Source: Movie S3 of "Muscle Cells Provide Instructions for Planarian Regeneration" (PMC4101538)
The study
The authors ask which cells in adult planarians (flatworms; probably Schmidtea mediterranea, judging from the gene model names) express genes that control body patterning during tissue turnover and regeneration.

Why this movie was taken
To identify cells individually, they developed a way to separate body tissue into single muscle fibres. Worms were cut into sagittal strips and incubated at 30°C in a calcium/magnesium-free-type buffer (CMF) with Liberase TH (collagenases I and II plus a neutral protease), for 45 min to 1.5 hr, with gentle flicking and pipetting. The movie appears to show such a preparation in transmitted light with Nomarski (DIC) optics: one panel, no fluorescent marker, colours not informative. Fibres lie among other dissociated cells, debris and tissue fragments. No genotype or drug treatment is mentioned for this movie. Frame interval, duration and scale are not given; no clock or scale bar is visible in the frames supplied.

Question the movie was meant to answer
What is the condition of the fibres after dissociation, and what, if anything, do they do over time?

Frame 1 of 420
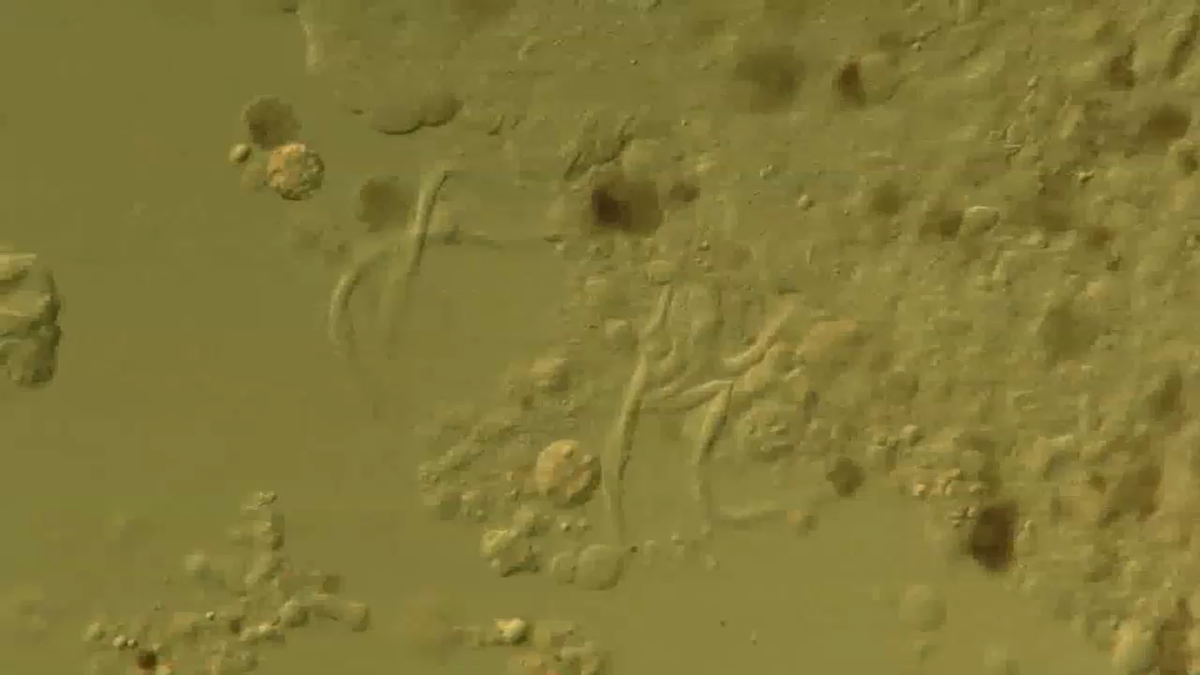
The muscle fibres have come partly free of the planarian's tissue but are still long and slender. Several extend from the edge of an undigested fragment into open fluid, gently curved and smooth-sided, while others remain tangled with rounded cells nearby. No striations are resolved.

From other work, planarian muscle cells are mononucleate and resemble smooth muscle in having scattered dense bodies rather than regular cross-bands, although some workers call them obliquely striated [PMC4744845]. Each has a contractile fibre packed with actin and myosin filaments, with the nucleus in a cell body set off to its side. In the body wall, circular, diagonal and longitudinal layers pull against one another and against the matrix, bending and shortening the worm. Liberase digests the collagenous matrix that anchors the fibres, and low calcium and magnesium weaken cell adhesion. A released fibre therefore has little load on it and could shorten freely if calcium rises inside it.

The round, granular cells beside the fibres may be gut phagocytes or gland cells, but shape alone cannot identify them. The fibres' continuous outlines suggest that they survived digestion without breaking up, though where they fade they are probably leaving the focal plane. One still frame cannot show whether they are alive. Shortening and relengthening of a fibre, as opposed to drifting with the fluid, would show that its contractile machinery still works.

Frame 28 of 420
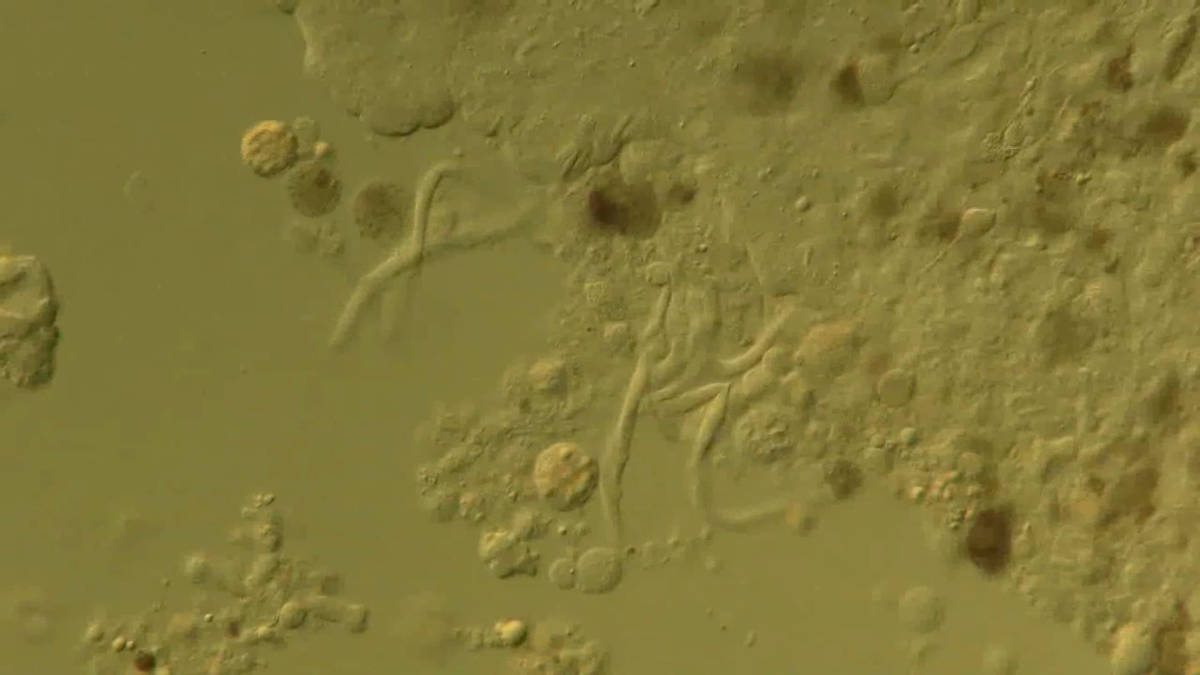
One partly freed muscle fibre contracts while its neighbours in the tangle stay still. Its free end draws back through the fluid, quickly over about the first twenty frames and then more slowly, until the part beyond the fibre that crosses it is roughly a third shorter. The hooked end opens into a straighter oblique line, the shaft becomes slightly stouter and the inner part tilts. Shortening with thickening fits actin-myosin sliding with little load to resist it. A fibre merely carried by flow should not thicken, and the one crossing it barely moves. The faint tail may have swung through the focal plane as well, so some of the apparent loss of length could be tilt. It has not relengthened yet, so whether it can recover is not shown.

Nearby, a cluster of granular and rounded cells turns clockwise through about two-fifths of a turn as a unit with little net travel, while an adjacent dark cell stays put. The cells evidently still adhere to one another. Beating cilia on an attached cell could probably drive this, since planarian epidermis and protonephridia are ciliated, but no cilia are resolved, and fluid shear could do the same.

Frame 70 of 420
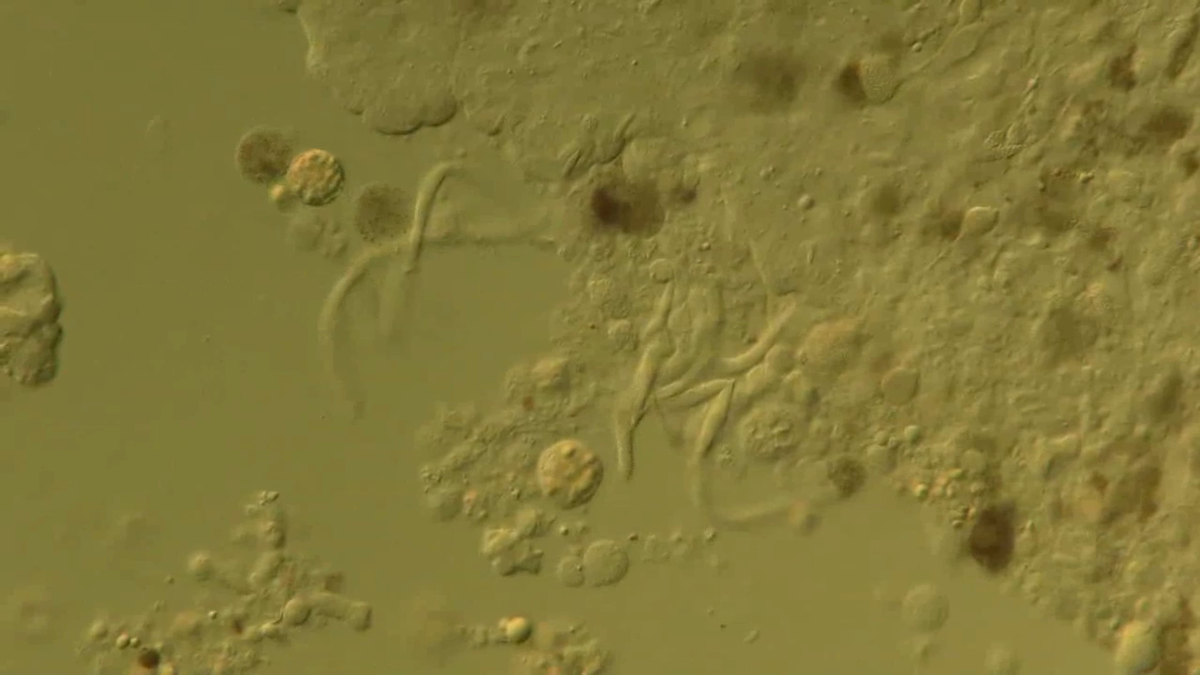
Two muscle fibres now change length in opposite directions, strong evidence that the contractile machinery survived dissociation. The fibre that had shortened stays short until about frame 40, then lengthens again, its free end reaching about as far into the fluid by frame 62 as at the start. The blunt end can be followed all the way, the shaft becomes more slender and the focus barely changes, so one cell has contracted and recovered. Each phase takes about twenty frames. Muscle cannot actively push itself longer; cross-bridges have probably detached as calcium fell, letting elastic elements in the fibre recoil.

In the tangle, a long fibre starts to shorten at about frame 60 and by frame 70 has lost roughly half of its freely hanging length. A mark partway along its shaft slides back with the free end, so the whole shaft is shortening rather than its tip leaving focus, and nearby fibres stay put, which argues against bulk flow. The two fibres in one fluid are out of step, as cells with separate calcium signals would be.

The attached cells keep turning clockwise, slowing after about frame 45; cilia remain possible but unresolved.

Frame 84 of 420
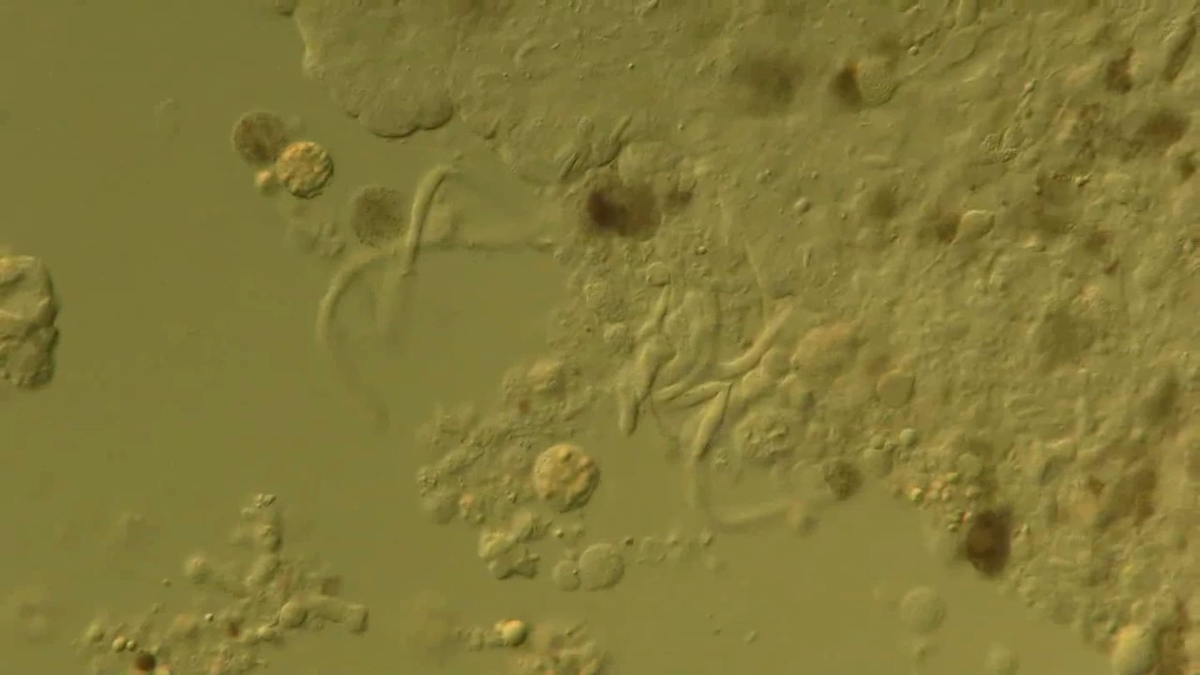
The fibre in the tangle goes on contracting, now gradually rather than abruptly. Its free end draws steadily farther toward the tissue, and the remaining shaft looks shorter and blunter while neighbouring fibres hold their places. Shortening with thickening is what a cell of nearly constant volume should do as actin and myosin filaments slide past each other. The rounded end stays sharp as it retreats and a mark on the shaft follows it, so this is active contraction rather than a tip tilting out of focus. The slower pace could reflect falling calcium, greater filament overlap or internal resistance; the frames cannot separate these.

The curved fibre continues to relengthen slowly, its faint tip reaching farther out and bending back toward the tissue. Its neighbour that crosses it barely changes. Fibres in the same fluid are therefore in different states, probably each with its own calcium level rather than responding to one shared stimulus.

The adherent granular cells still turn clockwise, but only slightly, with a small drift; the cause remains unresolved.

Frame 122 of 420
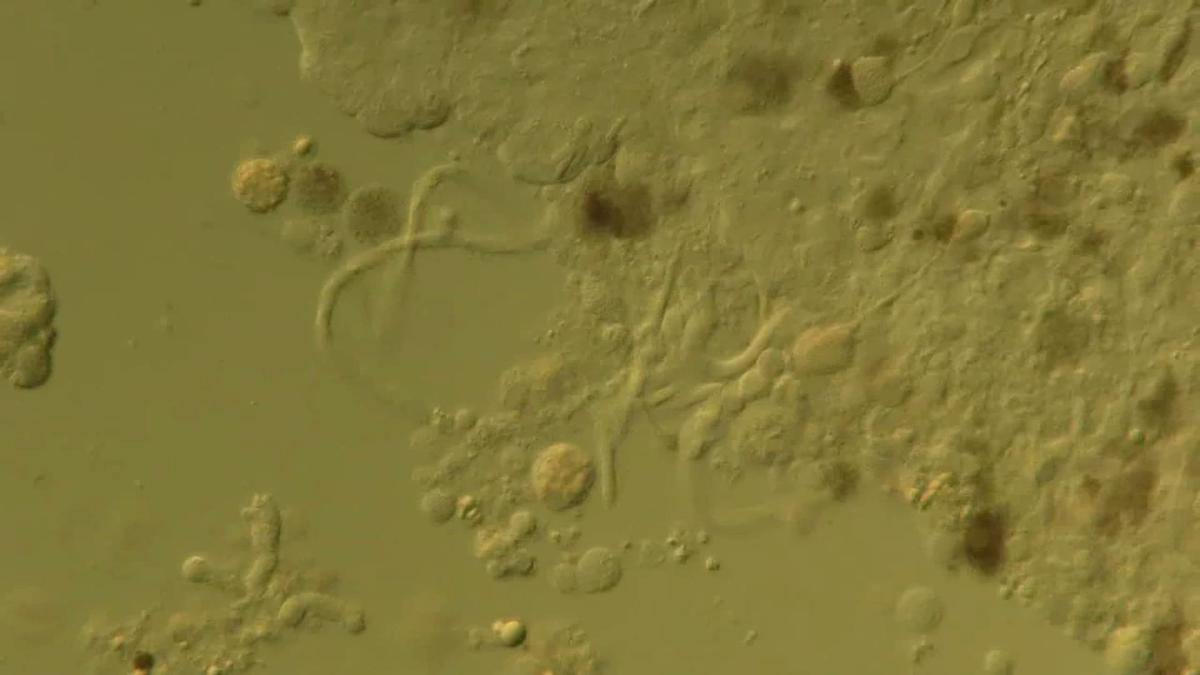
The contracted fibre in the tangle relengthens, completing a full cycle. It stays short until about frame 103, then its free end slides steadily back out of the tissue beside the large granular cell, recovering about two-thirds of the lost distance by frame 120 as the blunt shaft becomes longer and slimmer. The fibre is in view and in focus through the cycle, so this is one cell shortening and recovering, which drift or tilting explains poorly and which shows a living contractile cell. The return is nearly as brisk as much of the shortening was. Relaxation probably means it lowered its internal calcium, so its pumps and membrane survived digestion; recoil of its own elastic parts may extend it, perhaps aided by neighbouring fibres.

The curved fibre's faint end also sweeps farther toward the debris. A late focus change sharpens its shaft and blurs the fibre crossing it, so neither of those changes is biological.

The adherent granular cells speed up again, turning clockwise by nearly half a turn, fastest around frame 106, then nearly stop beside the stationary dark cell. Such intermittent rotation with little net travel suits cilia or a local tug, but the driver remains unseen.

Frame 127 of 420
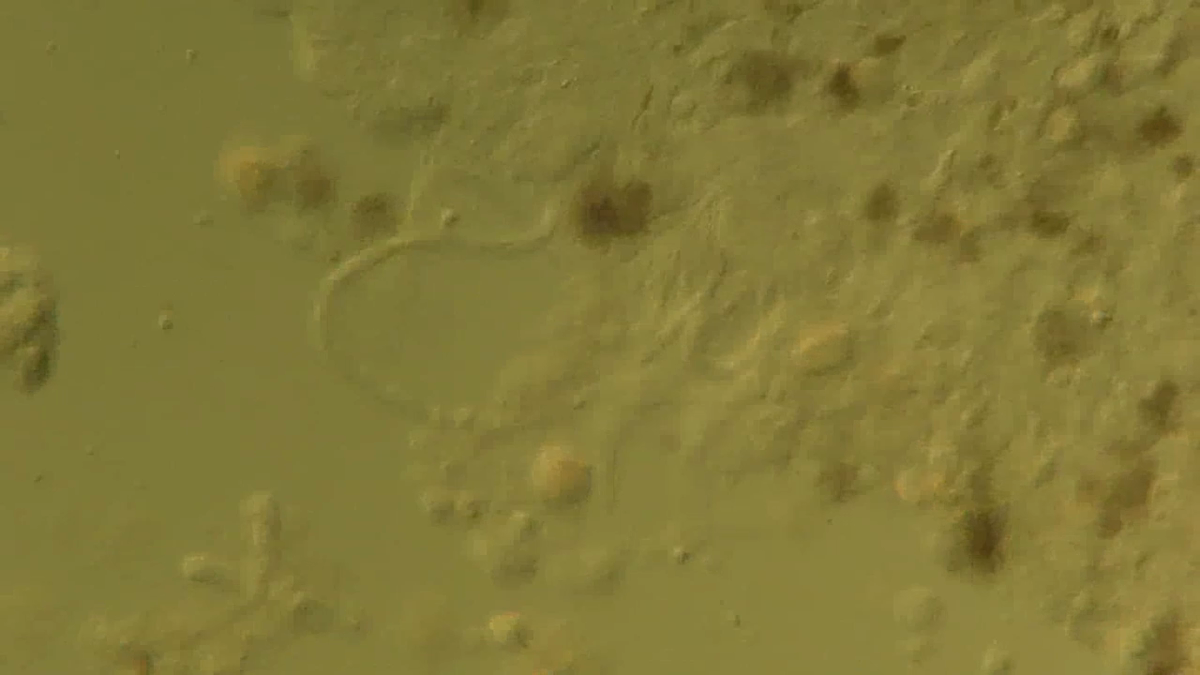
The muscle fibres show no clear contraction or relaxation over these few frames. The focus moves to another depth, so the tangled fibre beside the large granular cell fades in place rather than withdrawing, and the attached granular cells blur without clearly turning.

The new depth does show how the fibres are arranged. The curved fibre keeps a continuous outline while the one crossing it nearly disappears, so the two lie largely at different levels and may not touch at all. That would help explain why one could change length while its neighbour stayed still. The curved fibre's inner end now resolves as a bend toward the tissue beside the dark cell, where it is probably still anchored; its far end, near the debris, stays faint.

A small round knob sits against its shaft. It could be the side-set cell body that holds the nucleus, but it seems small for that, and a membrane bleb or stuck debris is equally possible.

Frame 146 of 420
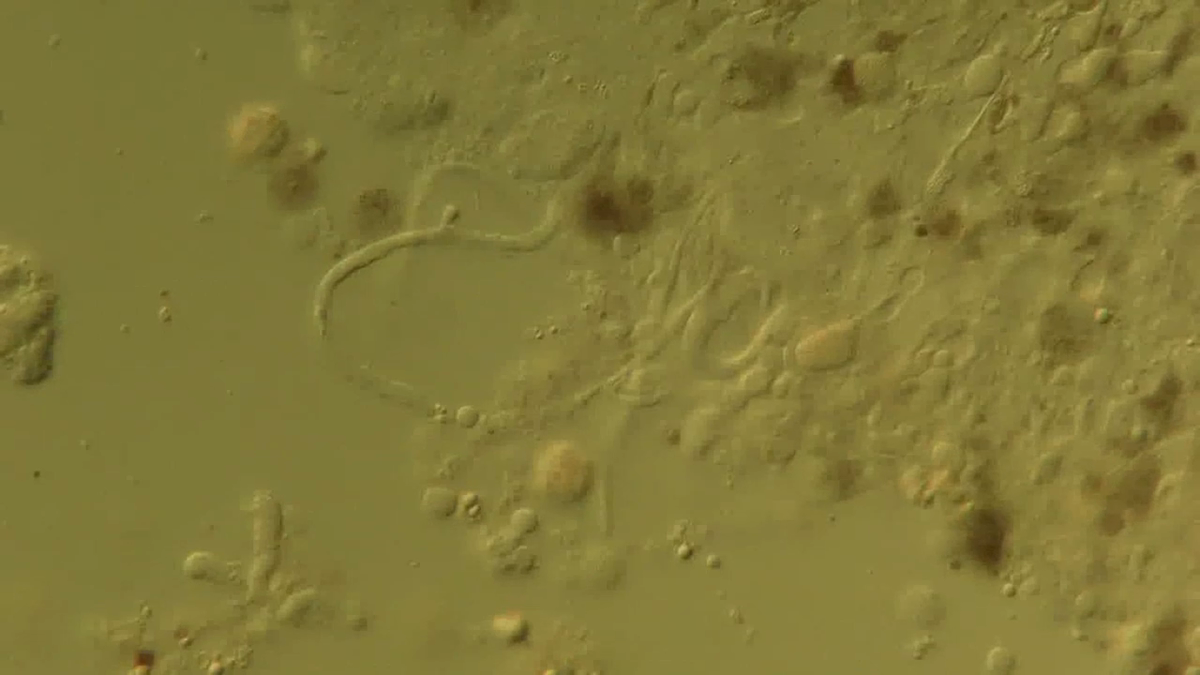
The fibre in the tangle has gone on relengthening while out of focus. When the image returns, its free end lies well beyond where it was before the blur, close to the pale round cells it reached at the start, so its relaxation is nearly complete. The curved fibre shows no further clear change: it returns with the same bends and a smooth, continuous shaft. The knob sits at the same place on a short neck. That makes loosely stuck debris less likely and fits either a side-set cell body or a bleb, though no nucleus is resolved.

The curved fibre's faint far part now runs to small round bodies at the edge of the debris. Its free end was seen travelling this way through open fluid, so it has probably come to rest against them as the fibre lengthened. The crossing fibre also proves to be arched, bending back toward the tissue.

The adherent granular cells also turn: the paler cell swings around its darker partner, moving the pair clockwise by roughly a tenth of a turn while the neighbouring dark cell stays put. Such local, same-direction rotation still favours ciliary beating or a tether over bulk flow, but neither is visible.

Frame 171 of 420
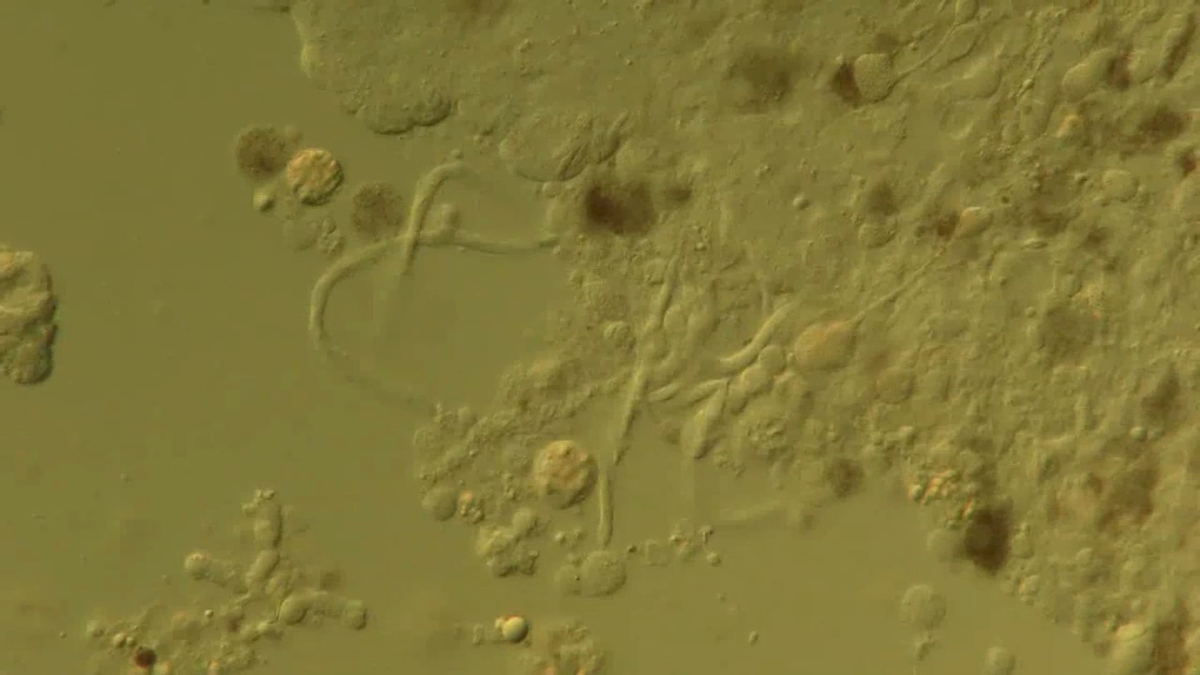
The attached cells are again the active part of this preparation, while the muscle fibres hold their length. The cluster turns clockwise by about two-fifths of a turn, accelerating to its fastest midway and then slowing. The pale granular cell swings around its darker partner, and a small pale cell sweeps with it, so the three move as one stiff body with firm contacts left after digestion. The neighbouring dark cell stays put. Because the turning keeps repeating in one direction, a tether now seems less likely, since it should wind up and resist. Beating cilia on an attached cell remain the best guess, though none are resolved and a local eddy is possible.

The curved fibre keeps its bends, a sign of neither contraction nor relaxation. As focus moves, the crossing fibre sharpens into a smooth, continuous arch while the curved one softens, supporting the idea that they lie at different depths. The tangled fibre's clearer shaft is likewise focus, not lengthening.

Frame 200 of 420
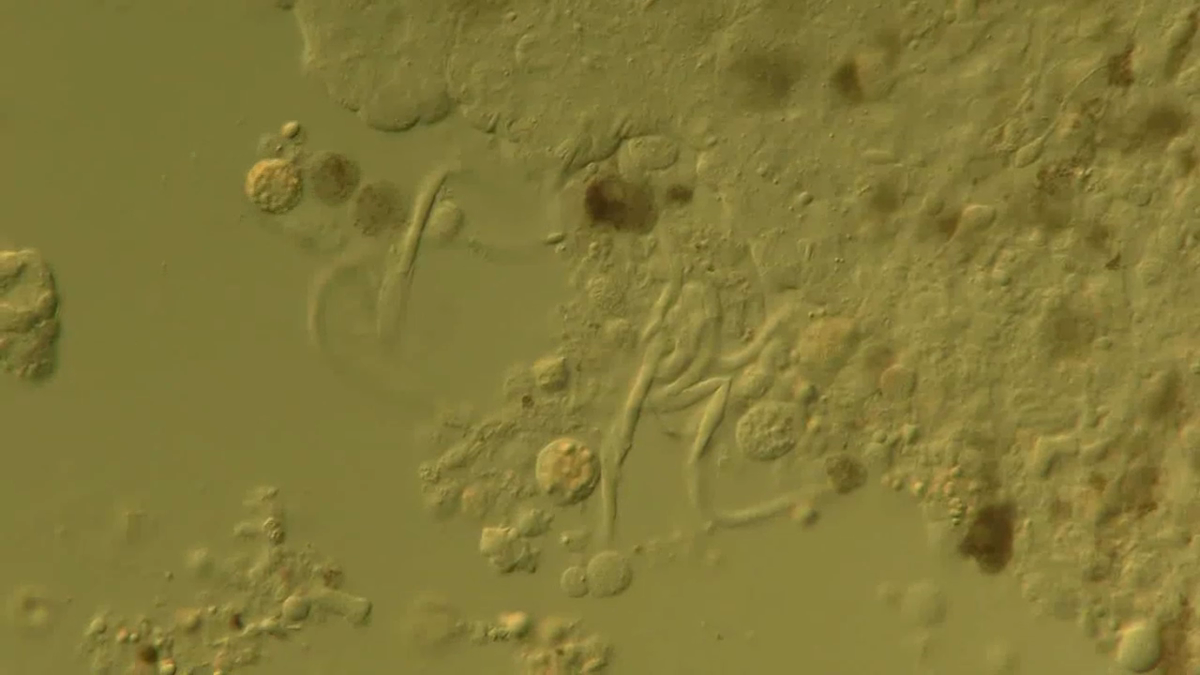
The attached cells drive this interval too, turning clockwise by another two-fifths of a turn or so with little net travel, while the fibres neither shorten nor lengthen clearly. The cluster starts slowly and is fastest near the end. The pale granular cell swings under and past its darker partner, which ends up beside the stationary dark cell, and the small pale cell keeps its place in the group. Repeated bouts in one direction further weaken a tether; uneven ciliary beating on an attached cell remains the best guess, but no cilia are resolved and a local eddy is still possible.

A change of focus reveals more of the crossing fibre's lower shaft, and a hooked fibre at the tangle's edge, so neither has grown longer. The knob, narrow with a short neck when the curved fibre was sharp, looks wide and rounded at the crossing fibre's level. It therefore spans some depth, joining the curved fibre by its neck and swelling toward the crossing fibre. That shape suits a side-set cell body better than a small flat bleb, though a separate cell touching the shaft is possible.

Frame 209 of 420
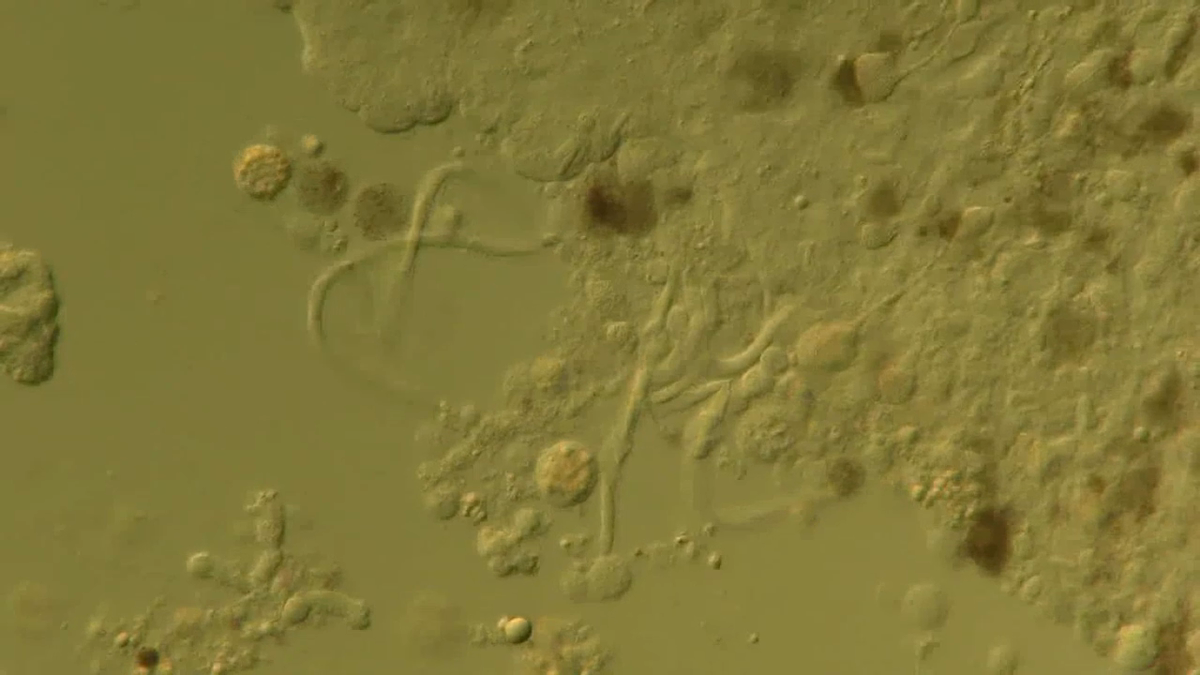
The muscle fibres hold their length while the attached cells keep turning slowly. The pale granular cell edges around its darker partner and the small pale cell swings over with it, a clockwise turn of about one-twentieth of a revolution. The neighbouring dark cell stays put. This continues the previous bout gently, so it adds persistence but nothing new about the cause, whether cilia or a local eddy.

As focus shifts, the curved fibre resolves as one smooth, unbroken strand. It runs from the tissue edge, across the level of the other fibre and around its bend, then fades near the debris. Such continuity suggests that the enzymes freed it without fragmenting it. Both ends now lie close to tissue or debris. The far one moved freely through the fluid when the fibre contracted and recovered, so any hold there is new and probably weak. The knob narrows again as focus returns toward the curved fibre, which repeats the earlier change with depth and supports a rounded body joined to that fibre by a neck.

